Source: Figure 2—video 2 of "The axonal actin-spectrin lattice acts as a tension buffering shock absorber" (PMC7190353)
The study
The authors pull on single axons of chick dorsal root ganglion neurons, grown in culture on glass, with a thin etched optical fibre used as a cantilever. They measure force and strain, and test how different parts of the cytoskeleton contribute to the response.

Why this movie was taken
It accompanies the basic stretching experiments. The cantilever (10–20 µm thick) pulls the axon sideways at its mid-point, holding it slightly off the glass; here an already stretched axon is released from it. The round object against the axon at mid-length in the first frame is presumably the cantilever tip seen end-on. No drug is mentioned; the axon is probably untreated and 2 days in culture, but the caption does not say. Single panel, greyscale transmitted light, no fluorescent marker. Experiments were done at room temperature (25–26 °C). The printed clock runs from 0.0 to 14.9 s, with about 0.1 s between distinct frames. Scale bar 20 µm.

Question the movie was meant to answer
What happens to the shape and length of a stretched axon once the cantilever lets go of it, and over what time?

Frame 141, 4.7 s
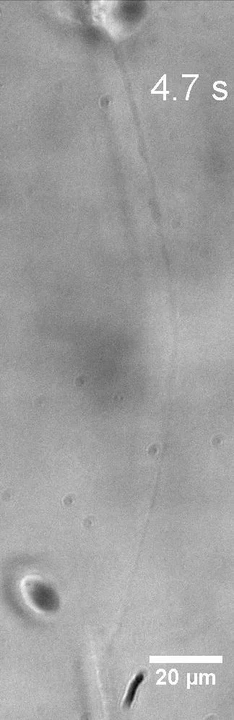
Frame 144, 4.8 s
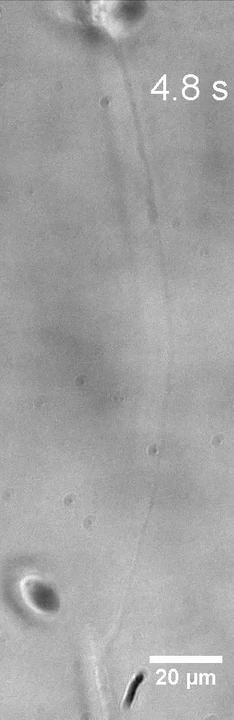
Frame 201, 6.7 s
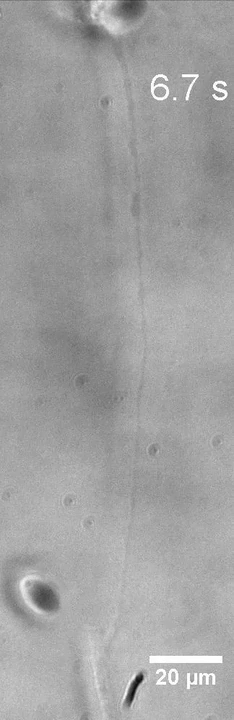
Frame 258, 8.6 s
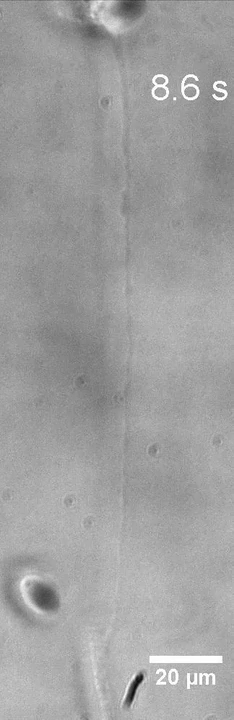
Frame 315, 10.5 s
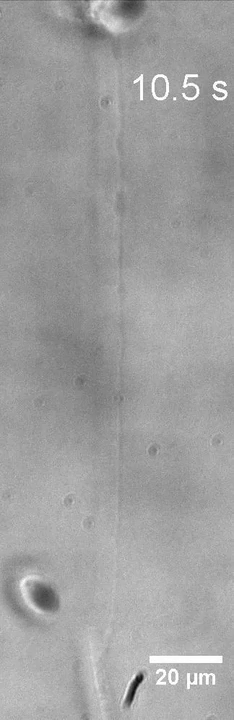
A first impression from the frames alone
The slow bow is flat-topped: the middle stays nearly straight and the bend collects near the ends. Seen: from about 6.4 to 9 s the central part of the axon is almost straight and drifts sideways nearly parallel to itself, while the clearest bends lie near the cell body and the distal process. Known mechanics: a uniformly tense string released from a V and slowed by even drag should round its apex and approach a half-sine, with least curvature at the ends. Inference: the observed shape suggests either that the middle is held back (for example by contact or near-contact with the glass) while the ends are suspended, or that tension is so low that local bending at the attachments dominates. Either would weaken the reading that the slow phase measures only internal viscosity.

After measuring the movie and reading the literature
Released axon keeps a kink, not flat top
In one filmed release, the axon did not recover as a flat-topped bow until perhaps the very end: it followed a rounded or slightly peaked arch with a small kink near where the fibre had touched it and short bends at its two attachments.

This rests on one axon and one release. Its height above the glass, its shape before pulling and a repeat could not be examined, so every cause below is inference.

A stretched axon, let go by the fibre that pulled it into a V, springs part way back and then drifts straight over about ten seconds. The first reader saw a flat-topped bow in that drift and suggested that the glass held the middle back, or that tension was too low to overcome bending at the ends.

I traced the axon in every distinct image. From 5.0 to 8.4 s a flat-topped curve was the worst of three shapes in 35 of 35 images, whichever ends or reference I used. Flat-topped axons drawn into the same images were recognised as flat, so the test could have found one. Whether the arch is better called a half-sine or a blunt triangle is beyond the tracing. After 8.5 s, with under 3 µm of displacement left, the evidence is mixed: a sine decomposition drifts towards flat, and 9 of 20 unreferenced images fit flat best, but none does after subtracting the final shape or leaving out the cell-body end.

What misleads the eye is probably that bends are local. There are bends at the cell-body neck and at the distal junction, but both remain in the final shape. The other bend is in the middle: a kink near where the fibre had pressed, larger than at all 13 comparison sites in 26 of 26 images from 6.4 to 8.9 s. It falls from 11-14 degrees to about 9 at 7.7 s and then fades, though in a narrow window about 5 degrees never go.

Why the kink exists is not settled. A local set that relaxes slowly is my first choice, because added local drag, even equal to about 44 µm of axon, predicts too small a kink later on. Against that, the kink roughly follows local speed between 5.2 and 9.8 s, as drag would require, and adding drag improves the overall fit. Part may be a fixed irregularity.

The suggestion that the glass holds the middle points the wrong way: in a taut thread, curvature gathers where resistance is greatest. The authors kept the axon off the glass during stretching, in medium thickened with methyl cellulose, so external drag deserves thought; shape cannot separate it from internal shortening.

The paper reports only recovery of length; the figures of the stretching experiment show no released axon. The nearest paper opened treats neurites as strings, without release. The other movie has no release. Interest is low to modest.

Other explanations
1. Middle held back by glass, ends suspended (first reader): about 5%. In a taut filament curvature follows drag times speed (established mechanics), so a straight moving middle would be the least resisted part. Methods say the axon, except at soma and growth cone, is kept slightly off the coverslip; that refers to stretching, and height after release is unknown.

2. Low tension, bending at the attachments dominates: about 25% as a contributor after 8.5 s. For: late a3 positive and 9 of 20 raw images best fitted as flat. Against: end bends persist in the final shape and the result vanishes in the inner window.

3. Extra drag near the attachments close to glass: about 20% for the late flattening; right sign, not separable from 2.

4. Kink from local drag (debris or swelling): about 25%. For: backward-pointing; wide-window kink roughly proportional to speed; better global fit. Against: the best fit needs extra drag equal to about 44 µm of axon (40 grid cells of 1.1 µm), no particle is evident at y 344 though swellings lie at y 290 and 325, and the predicted kink falls too fast.

5. Kink is fixed: about 20%. For: 4.9-5.6 deg remain in the narrow window. Against: the wide window falls to 0.3-1.2 deg. No image of this axon before pulling exists to decide.

6. Artefact of debris at y about 397: about 5%. Kink is seen by eye and synthetic half-sines do not create it.

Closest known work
PMC6043779 (nearest; opened by keyword passages): treats PC12 neurites as strings with tension, flexural rigidity and effective viscosity. Same filament mechanics; uses thermal fluctuations, not release. Left as new: only a local kink after a point load in one axon, cause untested.
PMC7190353 (source; opened by keyword passages): same movie, length recovery only.
PMC6275320 (opened by keyword passages): review; axons behave as solids to brief forces, as fluids over tens of minutes, and take up slack. No shape analysis.
PMC5997835, PMC10090399 (search listing only): stretch damage; not a point-contact kink.
From memory, not tested: undulations after rapid stretch with delayed recovery. Ten title/abstract searches returned no report of a kink at a probe contact; the search is weak for this.

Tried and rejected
My earlier argument against local drag (speed falls several-fold while the kink barely changes) was wrong and is withdrawn: speed falls 16 to 6.5 px/s from 4.8 to 7.7 s, and from 5.2 s on the wide-window kink roughly follows it. Turning budget by thirds: too window-sensitive. First jitter estimate (0.004 px): artefact of median filtering. Choosing half-sine over triangle: not resolvable. Drag-limited against length-limited recovery: shape does not decide; fitted tension/drag 1400-1500 µm²/s cannot become a tension without viscosity. No release in the other movie.

